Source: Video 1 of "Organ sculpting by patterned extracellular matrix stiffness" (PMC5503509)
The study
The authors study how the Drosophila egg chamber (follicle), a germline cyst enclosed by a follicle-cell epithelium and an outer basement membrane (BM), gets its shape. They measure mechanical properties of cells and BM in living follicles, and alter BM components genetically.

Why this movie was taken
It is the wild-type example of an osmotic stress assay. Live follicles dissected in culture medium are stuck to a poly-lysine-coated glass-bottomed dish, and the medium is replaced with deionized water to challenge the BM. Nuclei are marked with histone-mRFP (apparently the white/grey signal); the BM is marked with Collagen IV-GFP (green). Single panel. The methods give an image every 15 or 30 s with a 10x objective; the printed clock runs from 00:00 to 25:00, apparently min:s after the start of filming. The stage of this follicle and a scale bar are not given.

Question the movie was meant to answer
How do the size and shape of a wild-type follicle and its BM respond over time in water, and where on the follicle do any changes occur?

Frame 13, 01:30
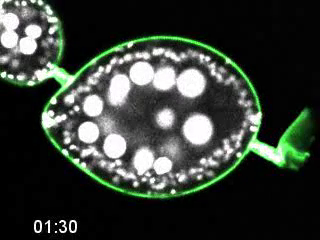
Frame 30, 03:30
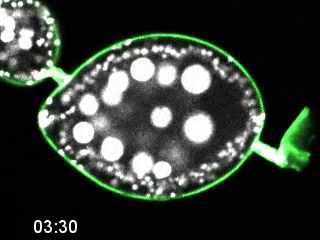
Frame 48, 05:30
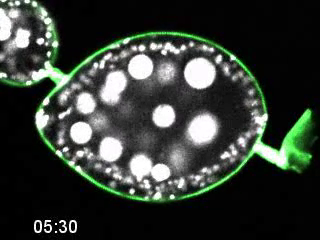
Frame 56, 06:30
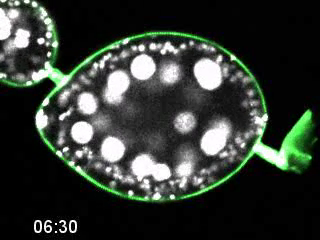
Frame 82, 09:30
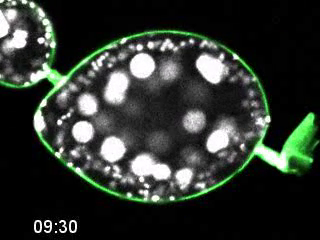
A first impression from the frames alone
Internal failure or flow event under an intact BM: swelling pauses while selected nurse-cell nuclei jump posteriorly. Seen: between 05:30 and 06:30 the central nucleus moves posteriorly by about a tenth of follicle length. The two large nuclei change from round to oblong, anterior nuclei hardly move, and the Collagen IV outline stops growing, then resumes by 07:00. The BM shows no opening, so this comes before shell failure by about 6 min. Inference: germline membranes or ring-canal-linked compartments may yield first, so the BM would be the last barrier to fail and later swelling would not be that of intact cells. Alternatives are transfer of contents out of the section or a hidden leak.

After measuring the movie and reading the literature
Egg-chamber cells shift suddenly before the shell bursts
In the one fly egg chamber filmed this way, swelling in water stopped for about a minute while nuclei in its rear half were suddenly displaced, about six minutes before debris was seen outside the shell; whether any cell broke could not be tested.

The cause of this event cannot be tested here: no wild-type movie has marked germline membranes, a leakage dye or z-stacks. What follows is one event in one follicle.

When a fly egg chamber is put in water its cells take up water and its collagen shell stretches. In this wild-type follicle the outlined area rose about 25% in 5.5 min. Then, for two 30 s intervals, it stopped: -0.27 and +0.02%, against about +1% just before and +0.8% just after. The same measurement finds the real burst at 17:30 as -2.4%. The slowing appears in 16 of 18 outline sectors; the two exceptions are near the poles, where tracking is poor. The neighbouring follicle, pushed through the stalk, stops too, and focus and stage are steady.

Inside, the stop coincides with sudden movement. The central nucleus, which had been creeping under 1 px per image, moved up to 12 px, about a tenth of follicle length from 05:30 to 06:30. The two largest nuclei were displaced and stayed misshapen, while anterior nuclei moved 0.3-2.2 px per image. So the first reader's observation holds, except that the movement starts by 05:30 and is outward as well as posterior.

The interpretation is open. The darker posterior cytoplasm, presumably the oocyte, lost 24-29% of its visible area at every threshold tried. That is not proof of volume loss: nuclei and blurred haze gained at least as much area, and at fixed thresholds the dark area was nearly back by 09:00. The dark/bright contrast survived, so oocyte and nurse cells did not grossly mix. I still slightly favour an abrupt failure of a posterior cell membrane with fluid loss through a continuous basement membrane, because it accounts for both the jump and the pause. Slippage of cells without lysis, exchange of area with depth, and a hidden leak at the pole that later breaches remain real alternatives. No red debris appeared outside during the event. Ring canals cannot be addressed.

Neither other swelling movie repeats it. The fat2 membrane-dye movie, with five time points, shows germline borders largely present until the burst interval. The brightfield movie lacks markers, and my tracking there failed.

The paper says the epithelium is disrupted well before bursting. Figures 3, 5 and 5-supplement 1 plot burst outcomes, and only two times of this follicle are shown. Osmotic rupture with abrupt volume loss is known in cultured cells in distilled water. What is new is the timing of an internal jump and pause under an intact-looking shell: a caution about this assay, not a principle.

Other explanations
1. Rearrangement without lysis (about 28%): epithelium or germline-epithelium adhesion yields, cells slip, bulk moves in z. For: nuclei press into the follicle-cell layer; haze rises as nuclei change depth; the paper says the epithelium is disrupted well before bursting. Against: does not by itself explain why the outline stops nearly everywhere, unless area was exchanged with depth.
2. Hidden BM leak out of plane or at the posterior stalk (about 18%). For: debris at this pole from about 12:30 and extrusion at 17:30. Against: no rise of red outside (40.3, 39.4, 38.5, 38.9 in the tip box), and swelling resumed. Clear fluid or an out-of-plane leak is not excluded.
3. Whole-follicle roll, focus or stage shift (about 7%). Against: anterior half, stalk and BM sharpness steady. Local z motion did occur.
4. Display or splice artefact (about 2%). Against: regular images and a progressive 2-3 image movement.

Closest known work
PMC7750460 (opened by passages) is the nearest for mechanism: CHO cells in distilled water swell into vesicle-like cells and often show slow ruptures, with leakage and volume loss in seconds. Same: osmotic challenge; abrupt volume loss resembles the pause if rupture occurred. Differs: isolated cultured cells, no BM, no linked cells. Left as new: the timing of an internal jump and swelling pause inside an intact-looking BM, in one follicle.
PMC5503509 (source, opened by passages): same movie; reports epithelial disruption before BM bursting, not this event.
PMC10335704 and PMC12467077 (opened, word searches): follicle BM papers, no matches for osmotic, swelling or burst.
PMC8896832 (search abstract only): physiological nurse-cell-to-oocyte transport.
Pastor-Pareja and Xu 2011, cited by the source as the origin of the swelling assay, was not opened.

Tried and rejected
Repeats or splices, focus or stage drift and outside debris do not explain the event. My first claim that the presumed oocyte lost 40% of its area, matching the swelling deficit, is withdrawn: over all dark pixels the fall is 24-29%, nuclei and haze account for it in area, and it mostly recovers. Depth of the follicle-nuclear layer in the lower-posterior sector rose from 16.0 to 18.3 px, but a large nucleus contaminates it. Outlines of two WT follicles in Video 3 failed and are not evidence either way. Track low177 hopped between nuclei and L86 was seeded badly.

